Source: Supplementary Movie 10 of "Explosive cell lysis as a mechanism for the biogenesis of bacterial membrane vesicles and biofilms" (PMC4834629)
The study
The authors grow thin interstitial biofilms of Pseudomonas aeruginosa between a coverslip and a solid nutrient gel, and use live microscopy, mutants and sequencing to ask how membrane vesicles and extracellular DNA are produced.

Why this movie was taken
It is part of the live super-resolution imaging used to look at where membrane vesicles come from. The strain is PAK; no stress treatment or mutation is mentioned. The lipophilic dye FM1-43FX (green) labels membranes; cell interiors and DNA are not labelled. Imaging is fast 3D structured illumination (f3D-SIM), with a resolution limit of about 110 nm; each acquisition takes about 1 s, so objects moving within that time may not be captured well. Left panel: the wider field, with a yellow box, scale bar 1 µm. Right panel: magnified view of the boxed area, scale bar 0.5 µm. The printed clock runs from 0 to 7.304 s over 8 frames, about 1 s apart if evenly spaced.

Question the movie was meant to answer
What happens to the stained membranes in the field and in the boxed area over these seconds, and how do their shapes and positions change?

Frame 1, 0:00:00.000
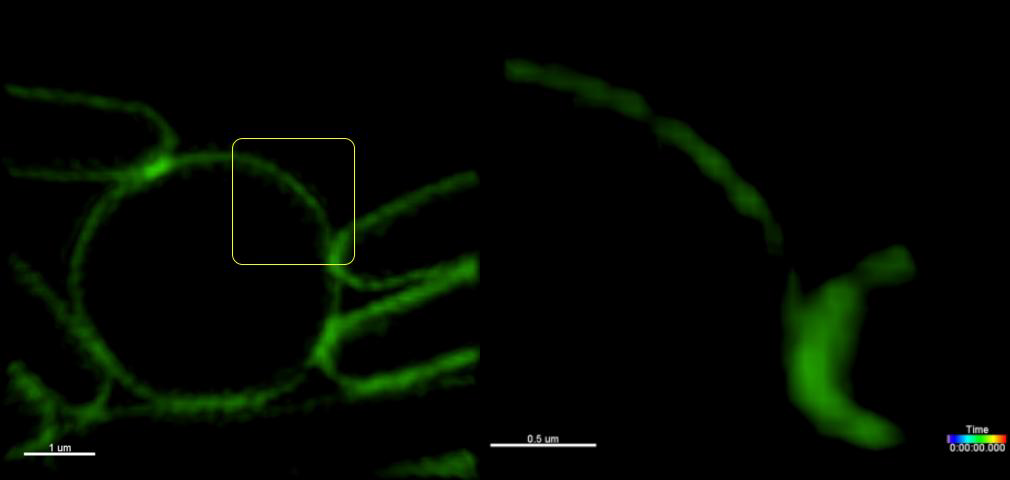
The system is a crowded *Pseudomonas aeruginosa* biofilm, in which each Gram-negative cell has an inner membrane, a thin peptidoglycan wall and an outer membrane. The wall normally holds the cell as a rod against turgor. FM1-43FX outlines these envelopes, but the two membranes lie too close together to separate at about 110 nm resolution. The experiment asks how such membrane becomes vesicles: by budding from living cells, or by some more drastic breakdown of the envelope.

One cell here is a nearly circular body about 3.6 µm across, with rod-shaped neighbours pressed against it. Its rounding is not recorded, but another movie of this strain shows a rod becoming round within about 7 s. Rounding implies that the wall no longer dictates shape, probably because peptidoglycan has been degraded, as the endolysin Lys is known to do in this species [PMC8131026]. The smooth, circular outline suggests a membrane under tension. The unlabelled interior leaves open whether the cytoplasm is still inside, although elsewhere in this study round cells exclude a DNA stain, so they are normally still sealed.

The envelope is brightest where neighbours touch it, most likely because two cells' membranes overlap there. In the boxed arc, the round cell's membrane is thin and uneven, with a gap near the neighbouring rod's pole. That could be a break, but weak staining or the display threshold could also produce it, since the wider view looks nearly continuous. No free vesicles are evident yet.

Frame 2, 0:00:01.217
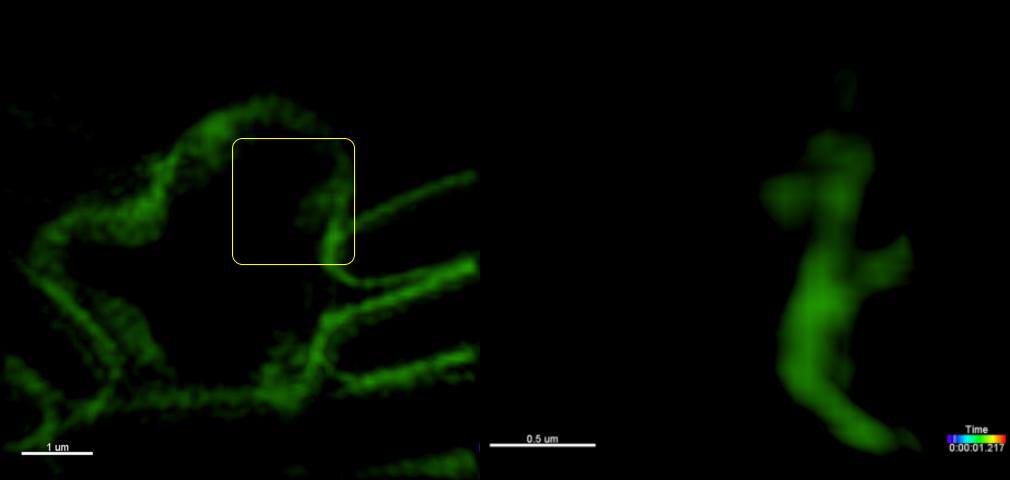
The round cell has burst: within about 1.2 s its smooth circle has become a ragged, thickened contour. Membrane has been thrown up to roughly 0.8 µm beyond the old outline at the top and about 0.6 µm at the left, yet it caves inward by about 0.4 µm between those bulges. Tense membrane would not hold such a shape, so turgor has probably been lost through a rupture, with the cytoplasm escaping unseen because it is unlabelled. A wall already too weak to bear the load would explain such speed, whereas budding from an intact cell would not.

The rods on the right keep their envelopes and positions, so this is one cell failing. The upper-left rod's outline has almost vanished, but faint traces of it lie about 0.3 µm closer to the burst cell. It is therefore probably moving inward fast enough to blur during the acquisition, and the inward cave, which faces its end, may be that rod pressing into membrane that no longer resists. In the box, the arc has gone and membrane lies folded against the rod's pole, with a lobe about 0.25 µm wide. Blur from motion adds to the thickening, and no membrane piece is yet clearly a closed vesicle. Whether the earlier gap was the rupture site remains unknown.

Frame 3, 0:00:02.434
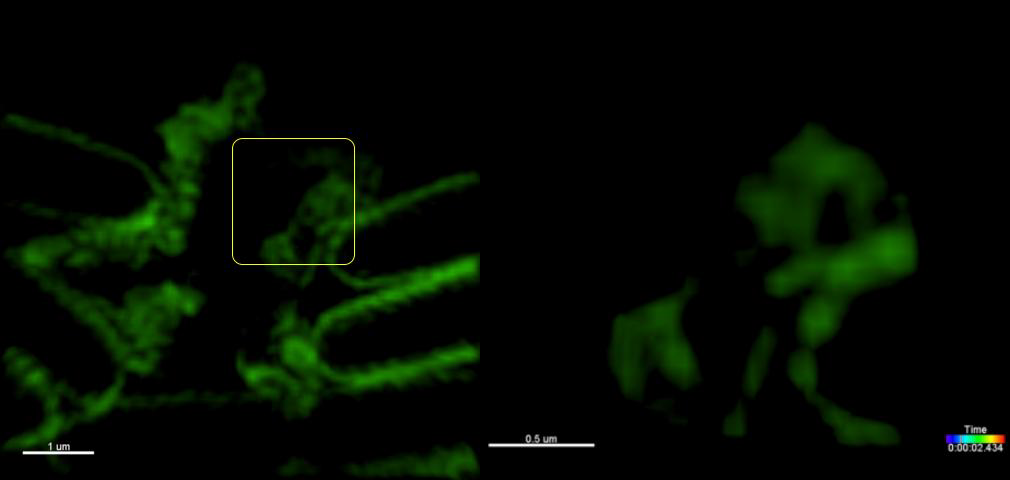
The burst cell's envelope is now breaking up. The ragged but largely continuous contour has split into separate clumps of membrane, most of them gathered against neighbouring cells, with gaps of about 1 µm where envelope lay a frame ago. Free bilayer edges expose lipid to water, so torn sheets probably retract, fold and curl, which would explain why membrane collects in clumps instead of simply fading.

In the box, the thick fold at the rod's pole has opened into a loop around a dark space roughly 0.1 µm wide, with fragments lying apart from it. Below the loop, a beaded line with swellings about 0.2 µm across follows the rod's curved pole where that pole lay before the burst, so it is probably the neighbour's own envelope with debris on it, not a strand pinching into vesicles. No piece is convincingly closed, and pieces may connect outside this plane.

The right-hand rods remain intact. The upper-left rod's outline has returned, so it did not lyse, but it now lies 0.4–0.5 µm closer to the burst cell than at the start. The lower-left rod has also edged inward. Neighbours that were pressed against the round cell are thus moving into the room it leaves, probably because its turgor no longer holds them back.

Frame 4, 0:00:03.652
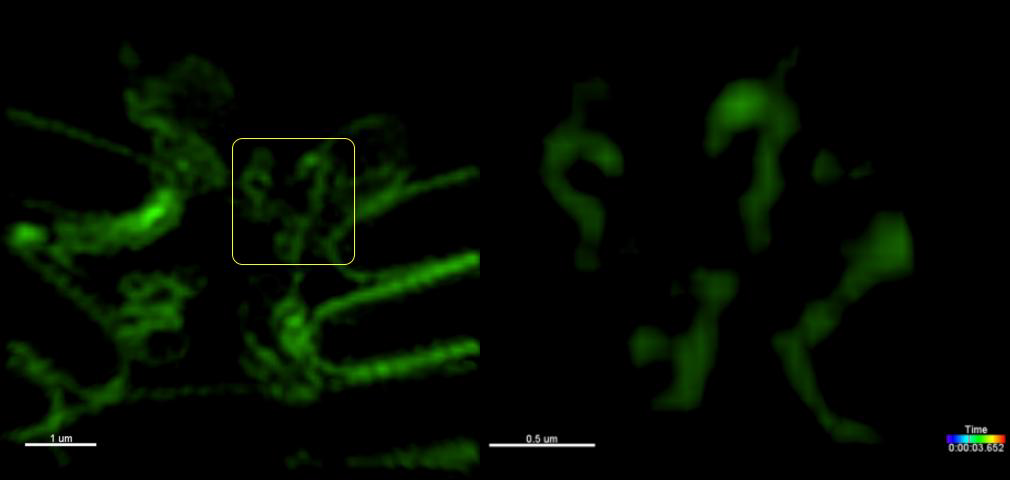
Torn pieces of the burst cell's envelope are now curling. In the box, the thick fold and loop have given way to separate membrane pieces, including two hooks about 0.35–0.45 µm across and a branched strand. Each is about 0.12–0.2 µm thick, so the thinnest parts approach the resolution limit, and a "strand" may be a curved sheet seen edge-on. Exposed bilayer edges are energetically costly, so a sheet that bends until its edges meet would seal into a vesicle. The hooks fit an intermediate in that process, but both remain open. The left hook lies where this plane held no membrane before, so it has drifted in or come from another depth.

Elsewhere, the upper-left clump has loosened into a faint rounded outline about 1 µm across, another faint outline has appeared beside the upper right-hand rod, and the lower-left clump has opened into loops, so membrane is opening out as well as compacting. None is demonstrably sealed.

The beaded line along the neighbouring rod's pole has barely moved, as expected of that rod's own envelope. The right-hand rods remain intact.

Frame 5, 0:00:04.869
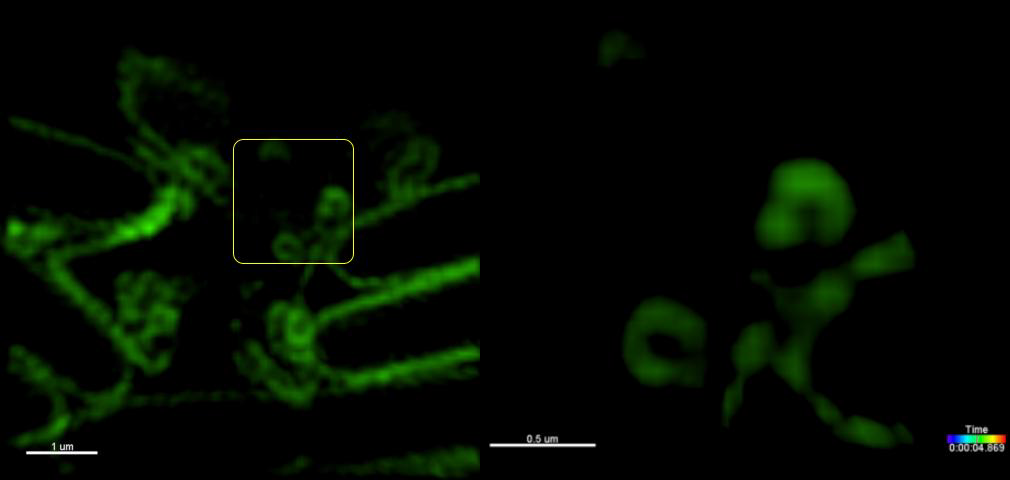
Membrane fragments from the burst cell are rounding up into vesicle-like bodies, within about 1.2 s. In the box, the long-tailed hook has been replaced by a compact, thick-walled arch about 0.45 µm across, probably the same piece with its tail curled or retracted. Near where the branched strand lay, a ring about 0.4 µm across now surrounds a dark lumen. It could come from that strand or from the left hook, which has gone; one-second sampling cannot distinguish them.

Curling removes exposed bilayer edge, so these shapes support the closure route proposed earlier. The ring is nearly closed, with a weak right side, while the arch still opens below; both look more complete in the wider view, so sealing is likely but unproven.

Not all the debris rounds up. The lower-left rod's flank facing the gap has roughly doubled in brightness while its far flank has not, so burst-cell membrane has probably spread along it. That rod has also crept about 0.2–0.3 µm into the vacated space since the start.

Similar loops appear beside the right-hand rods and in the lower-left clump, whereas the large upper-left outline remains open. The right-hand rods stay intact, so the vesicle-like bodies most likely come from the lysed cell's debris.

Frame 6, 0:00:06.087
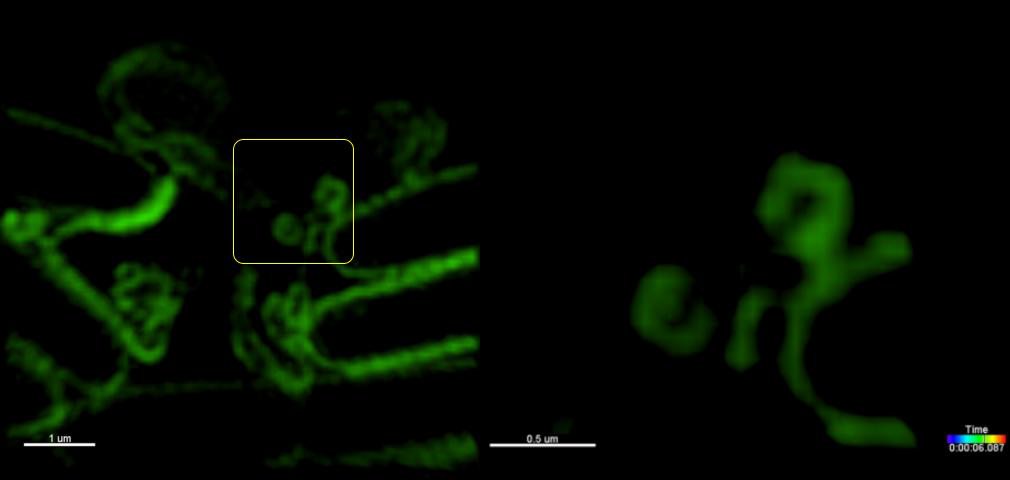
Vesicle formation from the burst cell's membrane has advanced: the boxed arch now encloses a lumen about 0.1 µm wide within a body roughly 0.45 µm across. Its opening has closed in this view, as expected if edges meet and fuse, although it now joins the neighbouring rod's polar membrane. That contact could be adhesion, or overlap at this resolution.

The other vesicle-like body moved about 0.15 µm relative to that pole while keeping its size, so it is probably detached and drifting. Its lumen is smaller, but the weak spot now lies at its upper right. It may have turned or shifted in depth, so sealing remains uncertain. Between them, a short curved strand is still open.

The rod's pole now appears as a smooth arc, so this neighbour's own envelope persists beside the debris. Along the upper-left rod, the ragged membrane has smoothed into a bright band about 2 µm long, probably debris lying flat against that cell. Elsewhere, the upper-left outline has expanded to nearly 1.9 µm, with a faint right side, while the lower-left loops persist. Debris is therefore producing bodies of very different sizes, as well as flat sheets.

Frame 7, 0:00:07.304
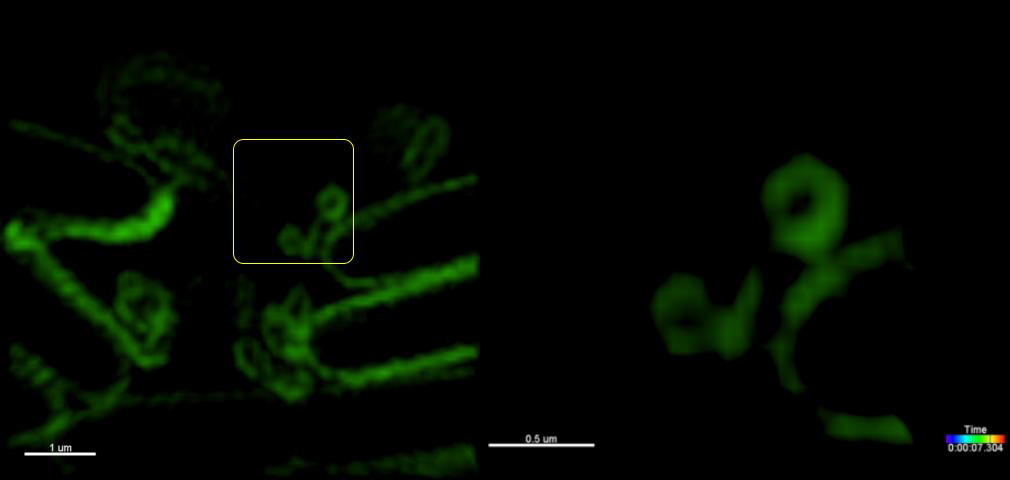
Membrane from the burst cell has settled into rounder, more vesicle-like bodies. In the box, the arch-derived body is now a smooth, unbroken ring about 0.4 µm across around a lumen of roughly 0.1 µm. It still touches the rod's pole. The junction looks slightly narrower, but by less than the resolution limit and in a frame that is dimmer throughout, so it cannot show whether the ring is a separate vesicle or is joined to the rod's envelope. Loss of irregularities is expected once free edges have sealed, although one plane cannot prove closure.

The second body has come together with the short curved strand, by adhesion, fusion or overlap, and its lumen, about 0.1 µm wide, is now faintly bounded all round. Debris is thus still rearranging and closing. In the lower-left clump, one outer loop about 0.8 µm across now dominates, with smaller loops still within it, and elongated rings stand out near the right-hand rods. The large upper-left outline has faded, perhaps by leaving focus.

The neighbouring rods persist; the polar gap in the box looks continuous in the wider view. Overall, the movie supports a route from one cell's explosive lysis to vesicles through fragmentation, curling and probable resealing within about 7 s.

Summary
A *Pseudomonas aeruginosa* cell depends on its peptidoglycan wall to contain turgor. One cell here was already round at 0 s, about 3.6 µm across, so its wall had probably been weakened; in this species the endolysin Lys is known to do this [PMC8131026]. By 1.217 s it had burst, and its envelope was ragged and partly thrown outward. By 2.434 s the envelope had broken into clumps beside neighbouring cells, and the upper-left rod had moved 0.4–0.5 µm into the vacated space. Exposed bilayer edges are energetically costly, which probably drove the next steps: open hooks and loops at 3.652 s, then rounder, nearly closed bodies at 4.869 s. In the box, one piece enclosed a lumen by 6.087 s and was a smooth ring about 0.4 µm across at 7.304 s. A second body met a curved strand and was faintly closed, while larger loops formed elsewhere and some membrane spread along neighbours. The neighbouring rods persisted, so the debris most likely came from the one burst cell. The dye follows membrane only; wall degradation and release of cytoplasm or DNA are inferred.

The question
The movie answers this clearly for the wider field: a round cell's envelope shatters between 0 and 1.217 s, and its fragments scatter, gather near neighbours and rearrange. In the box, a smooth arc becomes folded membrane (1.217–2.434 s), then open hooks (3.652 s), then vesicle-like bodies (4.869–7.304 s). These bodies shift by tenths of a micrometre, and one stays in contact with a rod's pole. A last frame, printed 8.521 s, still shows both bodies as rings, the second now with a clear lumen and touching the pole. The movie therefore supports vesicle formation from lysis debris, as described for explosive lysis in this species, where shattered fragments anneal into vesicles [PMC8289217]. It answers that origin only partly, because one-second sampling leaves fragment identity uncertain, a single plane cannot prove sealing, and the cause of lysis is not shown.

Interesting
First, the round cell may contain unusually large amounts of membrane. A 3.6 µm sphere has about 40 µm² of surface, equivalent to a rod roughly 11 µm long at the neighbours' 1.2 µm width. In another movie of this strain, a rod about 5 µm long rounded to only about 2.3 µm, roughly what its own surface would cover. Bilayers stretch only a few percent, so the cell here may have been a filament or have added membrane, unless it was flattened. Confidence is low; z-stacks and earlier imaging would test this.

Second, fragments have different fates. Some become 0.4 µm rings, others micrometre-scale loops, and smooth bright bands remain along the flanks of both left-hand rods, one about 2 µm long. Fragment size or adhesion to neighbours may decide the outcome. Confidence is moderate, although the bands include rod envelope; separate inner- and outer-membrane labels and cryo-tomography would help.

Third, neighbours move into the vacated space at different speeds. The upper-left rod shifts 0.4–0.5 µm by 2.434 s, the lower-left rod creeps about 0.3 µm, most of it by 4.869 s, and the right-hand rods move only about 0.1 µm. Lysis may release local crowding pressure. Confidence is high for the shifts and low for the cause; tracking neighbours across many lysis events would test it.

